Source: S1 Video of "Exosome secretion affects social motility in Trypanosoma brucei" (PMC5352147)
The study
The authors use procyclic (insect-stage) T. brucei, a flagellated parasite, grown in culture and on semi-solid agarose plates. They switch off chosen genes by tetracycline-induced RNAi and test whether vesicles released by the cells influence the group migration of parasites on plates (social motility).

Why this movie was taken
It is a control for plate assays in which wild-type colonies are spotted near colonies of silenced cells. It shows a colony silenced for SmD1, a core Sm protein of the spliced leader RNA particle needed for trans-splicing; silencing it severely impairs growth. A companion movie shows a SEC63-silenced colony. Filming is at about 60 h after plating according to the caption (the text mentions about 100 h). Single panel, grey-scale, no fluorescent marker described; Olympus IX81, room temperature. Printed clock 00:00 to 13:45 h, 56 frames, so about 15 min per frame. Scale bar 200 µm. No structures are labelled.

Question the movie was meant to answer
What is the condition of the cells in the SmD1-silenced colony on the plate, and is there any movement or change in the colony over the filming period?

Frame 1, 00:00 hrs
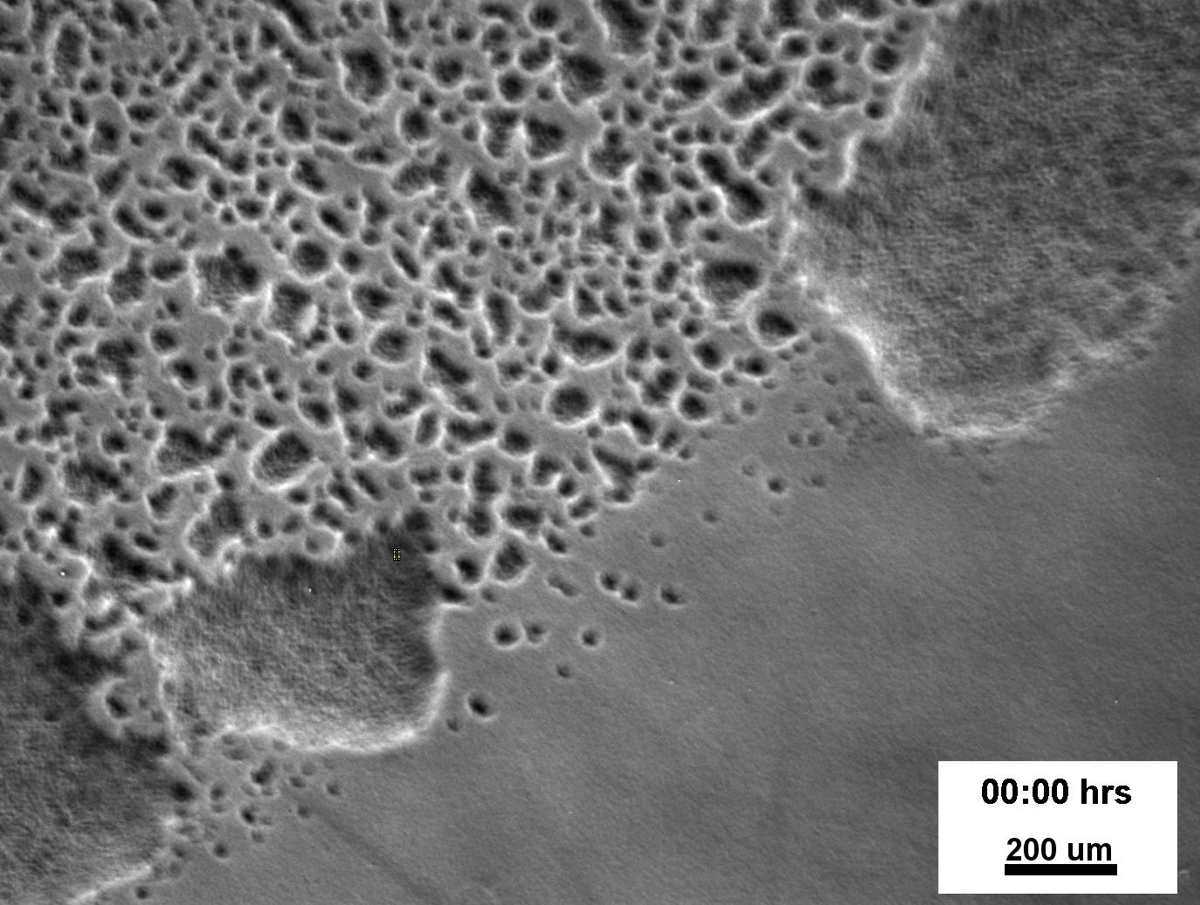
The system is the edge of a colony of procyclic *Trypanosoma brucei* on semi-solid agarose. Each cell is roughly 20 µm long and swims with a flagellum attached along its body. On such plates, wild-type parasites collect at the colony rim and advance together through a thin film of surface fluid, as multicellular projections. These cells are depleted of SmD1, a core protein of the spliced leader RNA particle. Trypanosomes trans-splice a spliced leader onto essentially every mRNA, so losing SmD1 should progressively starve them of new proteins, including those for growth and motility. The control asks whether such cells still live, move or spread, which matters for interpreting how wild-type neighbours respond to them.

At the start the population is patchy. Two broad lobes, with part of a third, have a fine-grained texture that suggests densely packed cells, and their smooth, rounded fronts border bare agarose. Between and behind them lie hundreds of separate pockets, from about 10 to 90 µm across and half of them under 30 µm, probably small cell groups or droplets. A few pockets sit beyond the main margin. The lobes suggest earlier outward spread, but a single frame cannot show whether the cells are swimming, or whether the pockets are growing clusters or remnants of a thinning layer.

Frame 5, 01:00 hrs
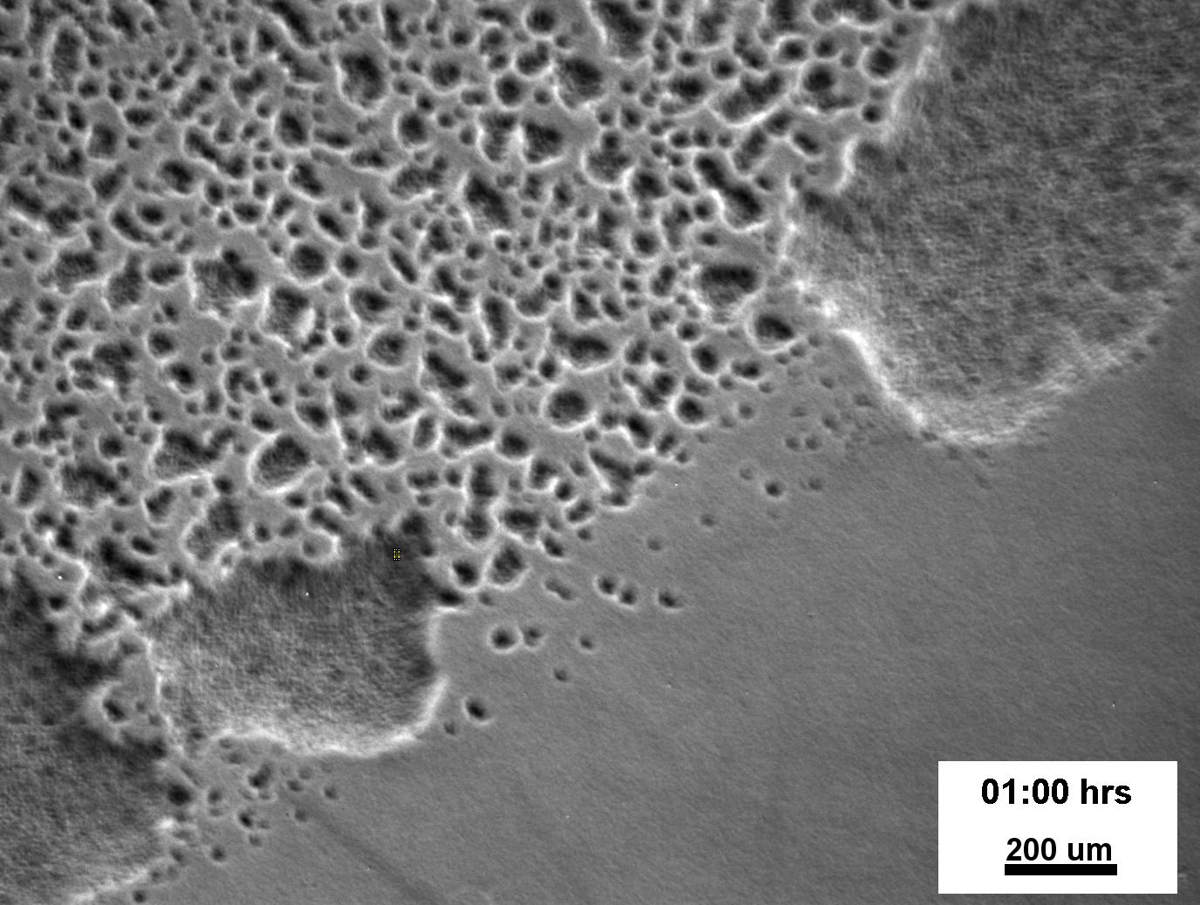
The colony holds its ground in this first hour, and most of its packed cells barely move within it. Both lobe fronts keep their shape, and any advance of the larger one is about 10 µm at most, less than one cell length, once the slight drift of the whole field is discounted. The grain inside the lobes also stays largely the same from frame to frame and is mostly recognisable after an hour. In other procyclic cultures, cells in such layers keep swimming at several µm per second behind the fluid border (PMC7987620), which should replace the grain completely in 15 minutes. Most of these cells are therefore stationary, not swimming freely behind a pinned edge. Dead cells, or living cells too weak or jammed to travel, would both fit.

The stillness is not complete. The grain changes faster along the lobe rims than inside them, and one compact cluster of pockets, about 100 by 150 µm and some 250 µm from the larger lobe, changes internally in every frame while its neighbours stay fixed. These are probably places where some cells still move. The other pockets stay separate, with no clear fusion or growth. Several of the smallest beyond the margin look slightly smaller or fainter, probably from drying, which argues weakly against growing clusters.

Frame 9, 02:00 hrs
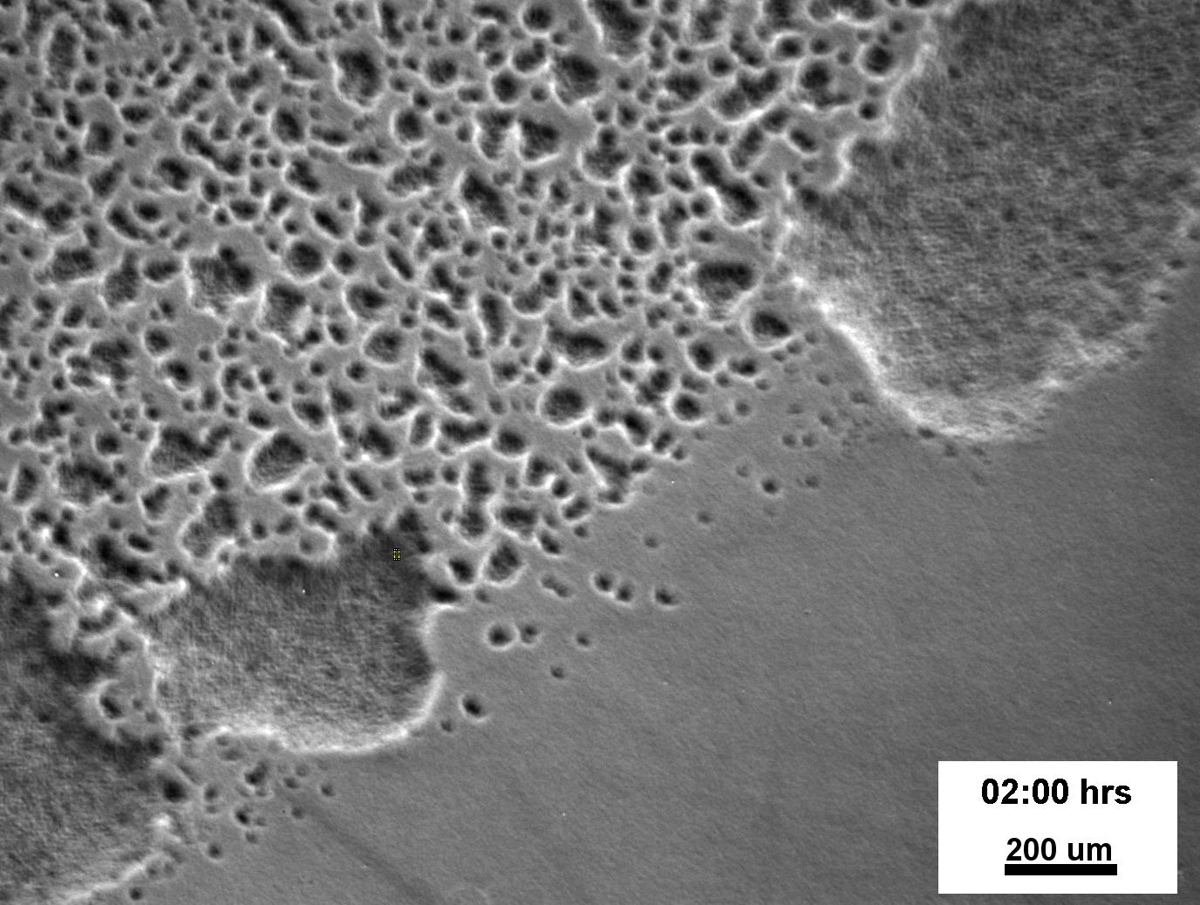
The silenced colony still does not advance. Once the slight drift of the field is removed, the fronts of both lobes sit within about one cell length of where they were an hour ago, and no new projection forms. The lobe interiors keep most of their grain over this hour too, so the arrest extends to most of the packed cells and is not only a stalled fluid edge. This fits cells failing as SmD1 loss blocks mRNA maturation, but it does not show whether they are dead. The rims and the one restless cluster of pockets keep changing faster than the rest.

Small dark pockets along the outer rim of the larger lobe are now easier to see, but several were already present faintly at the start and the picture has gained contrast, so this is not clear evidence that the rim is retreating. Behind the margin, the larger pockets keep their neighbours and none fuse. One change is abrupt: between 01:45 and 02:00 a thin neck joining two pockets gives way, leaving them separate. Fluid bridges that thin and snap would favour the pockets being remnants of a shrinking layer over their being growing clusters.

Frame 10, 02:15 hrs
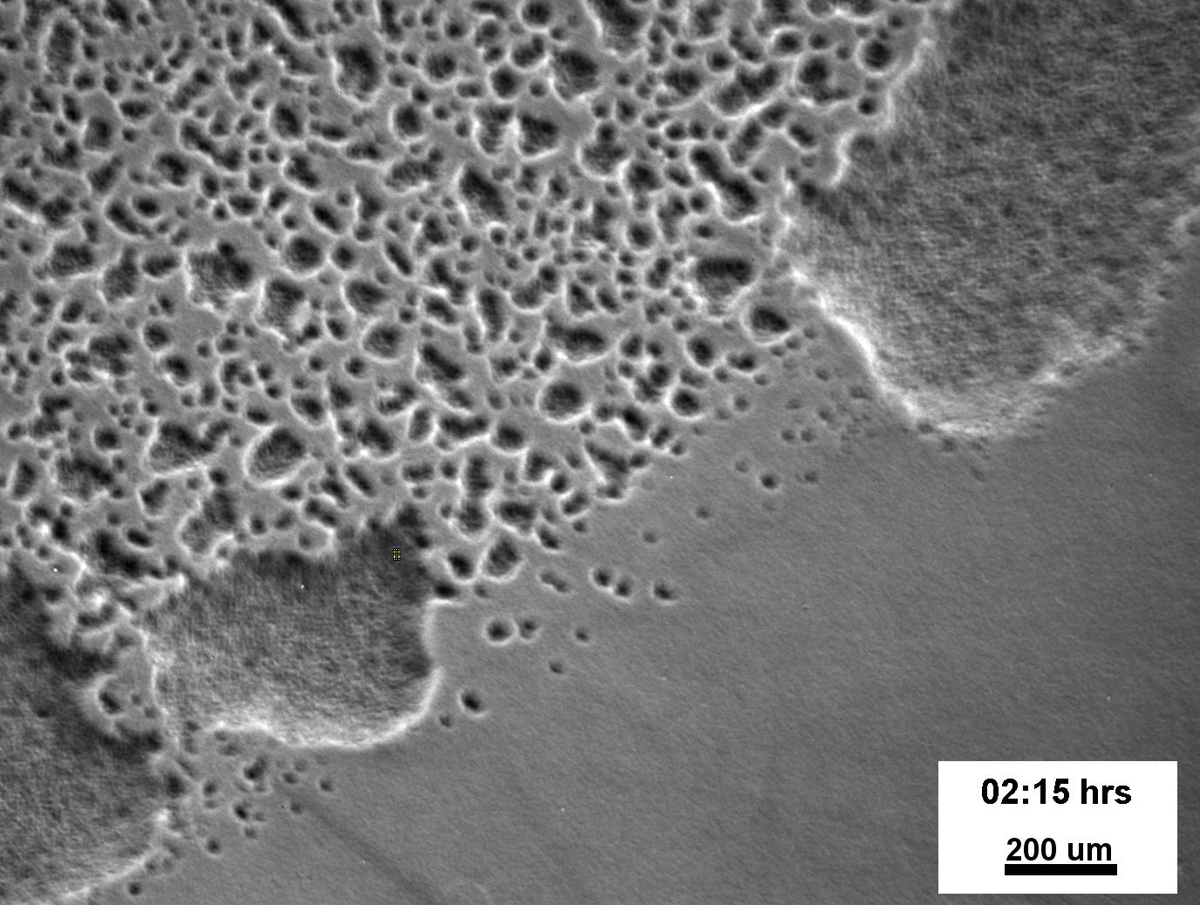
The colony stays essentially static over these 15 minutes. Both lobes keep their fronts once the small drift shared by the whole field is discounted, and the pockets behind them keep the same outlines and neighbours, down to their notches and paired shapes. No group visibly merges, divides or sends out a projection, so any swimming inside the pockets is not moving their boundaries. Each group is probably held by the edge of its own fluid, with too little collective push or fresh fluid to spread. That fits cells weakened by SmD1 loss, but does not show that they are dead.

The outer rim of the larger lobe remains uneven, without a clear further retreat. The droplets beyond the margin also persist with little change in size, so this interval adds no support for the earlier suggestion of a shrinking layer; any drying must be slow.

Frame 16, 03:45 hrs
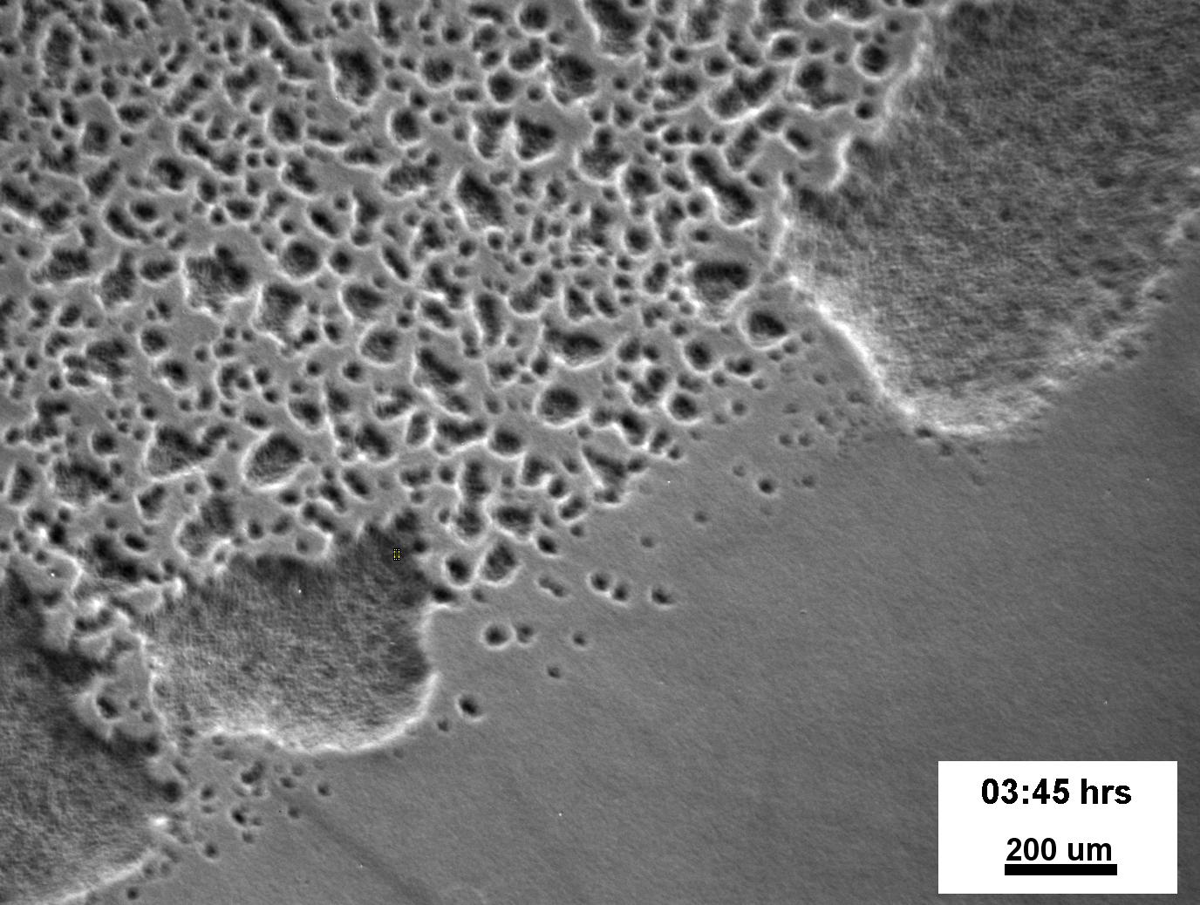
The silenced colony remains stalled for another 90 minutes, with its cells producing no detectable collective migration. After the small shared drift is discounted, both lobe fronts stay within about one cell length of their earlier positions, and no projection forms. The grain inside the lobes looks more mottled, yet most of it is the same grain as 90 minutes ago. The packed cells are therefore mostly holding still, and the stronger mottling probably means the layer's relief is deepening as it settles or dries. Grain along the rims turns over faster.

The small pockets now lose a little size, about 4% on average, and several droplets beyond the margin shrink by about the same or slightly more. This supports slow fluid loss with no growth to offset it, consistent with the growth defect caused by SmD1 loss. Larger pockets keep angular, notched shapes that free fluid would round up, so they are probably pinned to the agarose or stiffened by packed cells. A few give way suddenly: one changes shape between 02:15 and 02:30, and another small one draws together between 03:15 and 03:30. Such jumps fit pinned edges that hold, then slip.

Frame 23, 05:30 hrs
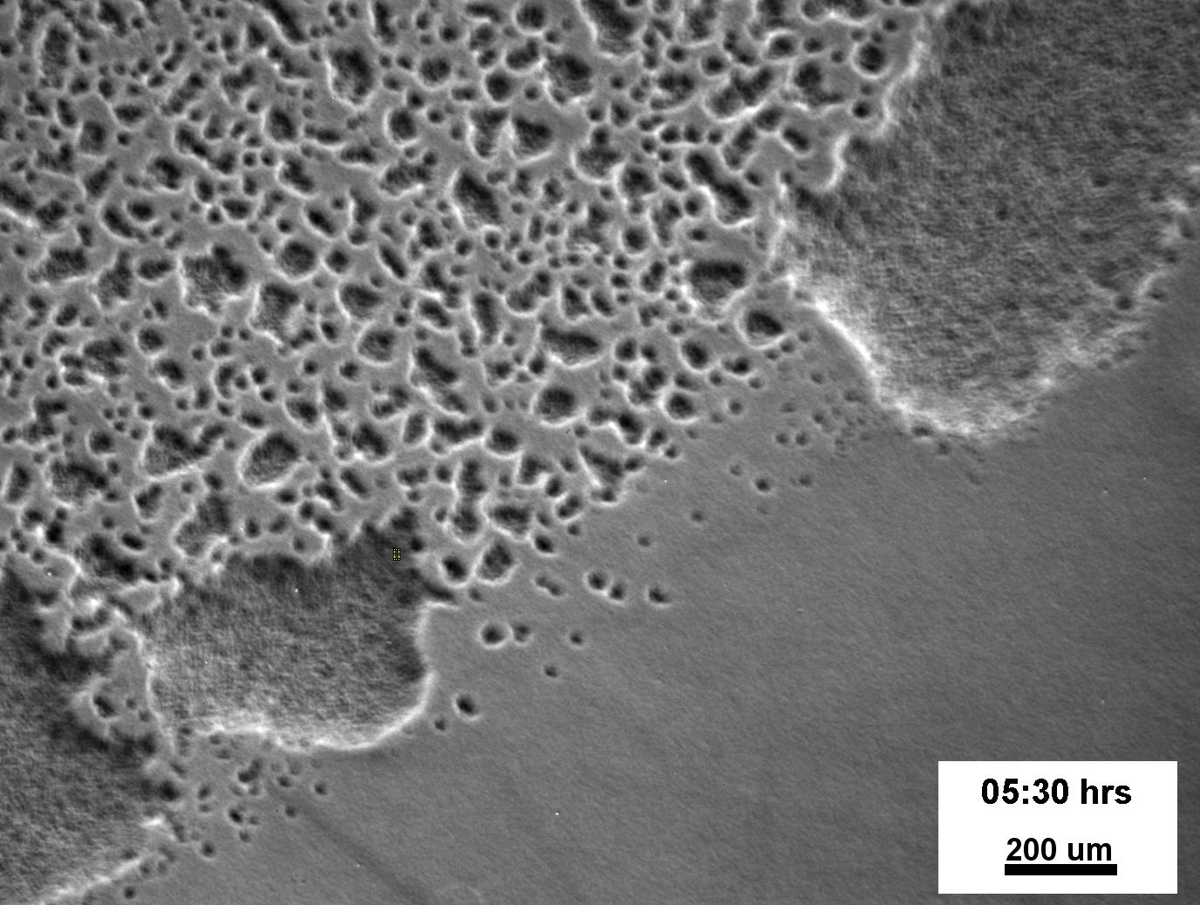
The silenced colony still makes no outward migration, but the rim of its larger lobe is locally active. On the far side, a dark pit that first appeared at about 03:30 keeps deepening through 05:30 beside notches that stay put. Either fluid is draining from that spot or cells are shifting away from it; the pit is about a cell length across and nothing bulges outward. The rest of that rim is about as scalloped as before, so it does not show a general retreat.

Inside the lobes most of the grain again persists over these 105 minutes, while the rims turn over faster. The restless cluster near the larger lobe goes on changing, and a second, smaller group just behind the smaller lobe behaves the same way. Hundreds of other pockets show almost no such change, so residual cell movement is probably confined to the lobes, chiefly their rims, and to these few islands.

The inert pockets keep shrinking slowly, the small ones by another 4% or so, without fusion or growth. One large pocket abruptly withdraws a corner between 04:00 and 04:15. This fits drying from pinned edges around cells weakened by SmD1 loss.

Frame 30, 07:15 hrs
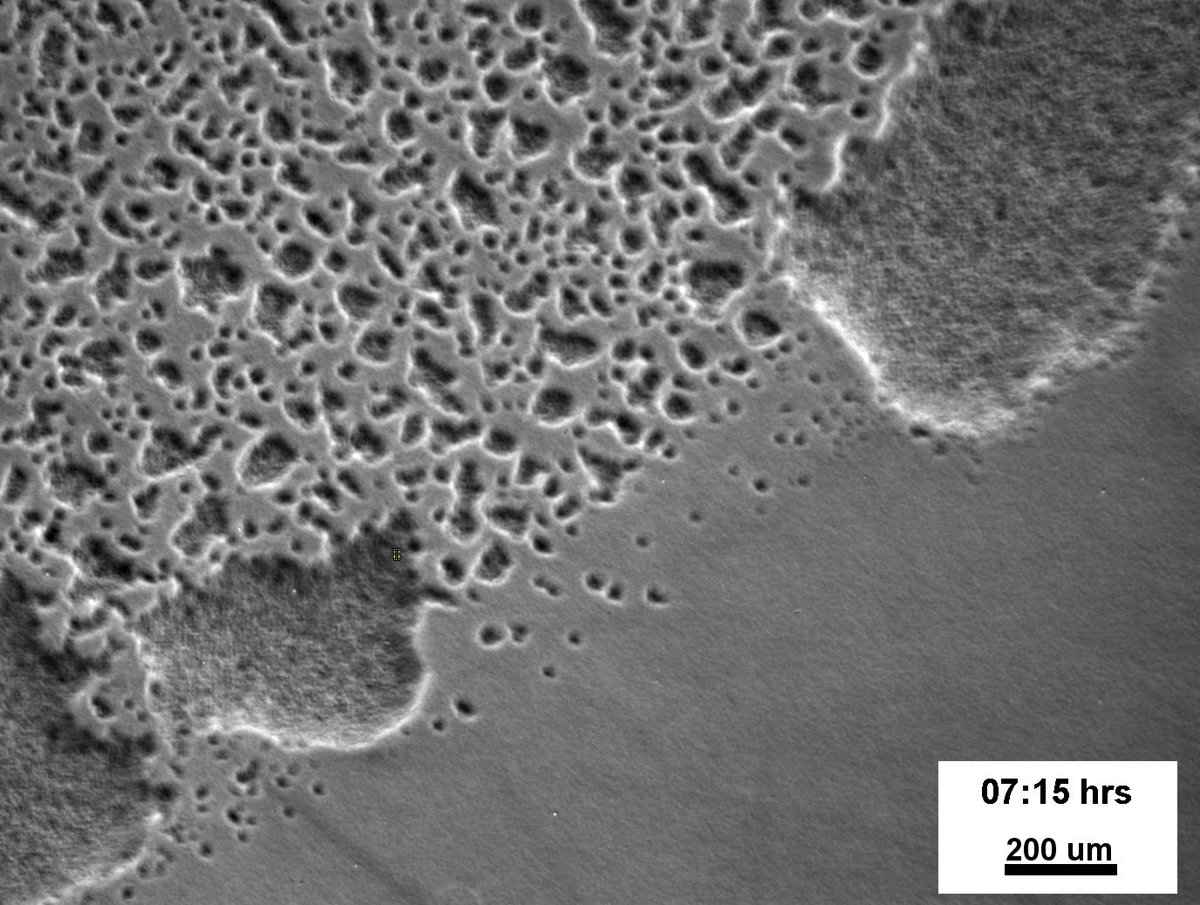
The silenced colony remains stalled as a whole, but the fluid or cells at its edge can still shift locally. On the far side of the larger lobe, the dark pit goes on deepening until 06:00, is mostly filled by 06:15 and is gone by 06:30, leaving a more even rim there that stays that way to 07:15. A pit that takes over two hours to form and about 15 minutes to fill suggests a sudden release: fluid flowing back over a pinned spot, cells moving in, or both. At least this part of the rim's change was reversible, and it leads to no projection, so it is not collective migration.

A small dark spot inside this lobe keeps its place throughout, and most of the surrounding grain persists, so the interior is not mixing. Some pockets also change in single steps: a small one between the lobes collapses to a faint trace by 06:00, and a larger one changes shape between 06:15 and 06:30. The small pockets as a whole lose a further 4% of their size. Slow drying with sudden slips fits both, still consistent with poor growth and weak collective motility after SmD1 loss, without showing that the cells are dead.

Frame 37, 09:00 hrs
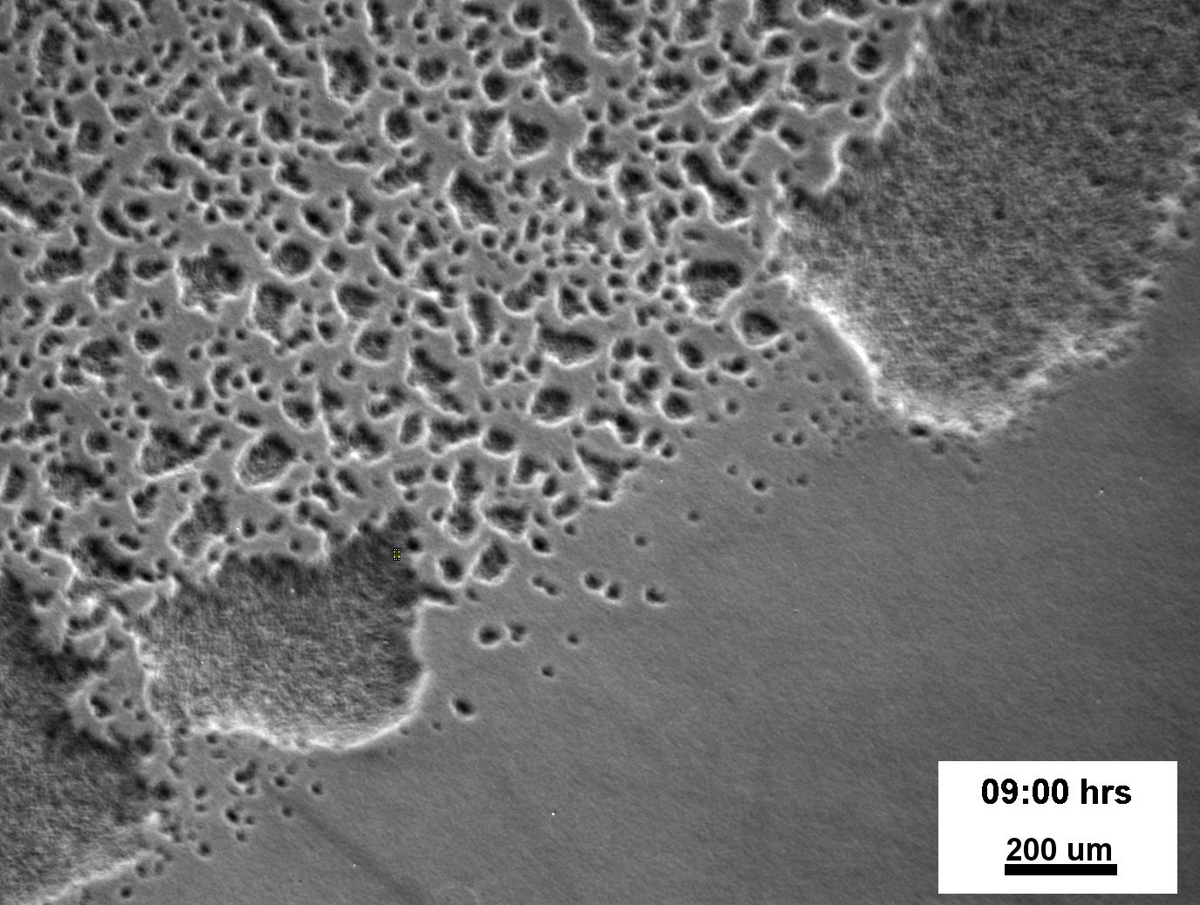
The silenced colony is still not migrating, and the clearest changes are now sudden slips among its pockets. Between 08:00 and 08:15 one pocket far behind the margin loses much of its dark relief, leaving a wider gap beside its neighbour. Between 08:30 and 08:45 a tall, compact one slumps into a broader, shallower shape. Each was steady for hours before and stays in its new form afterwards. Swimming cells would give continual change, so these steps more probably mark a drying mass breaking free of a pinned edge and settling.

Along the far side of the larger lobe, the scallops and the pockets that sit against the rim stay in place and stand out slightly more, with only a faint darkening where the earlier pit had filled. That argues against directed advance or a general retreat. Cells at the rims and in the two restless clusters still show more frame-to-frame change than the lobe interiors, where most of the grain holds.

Most larger pockets keep their places and neighbours, while isolated droplets beyond the margin keep shrinking slowly. The stability fits weak growth and absent collective motility after SmD1 loss, with a minority of cells probably still moving.

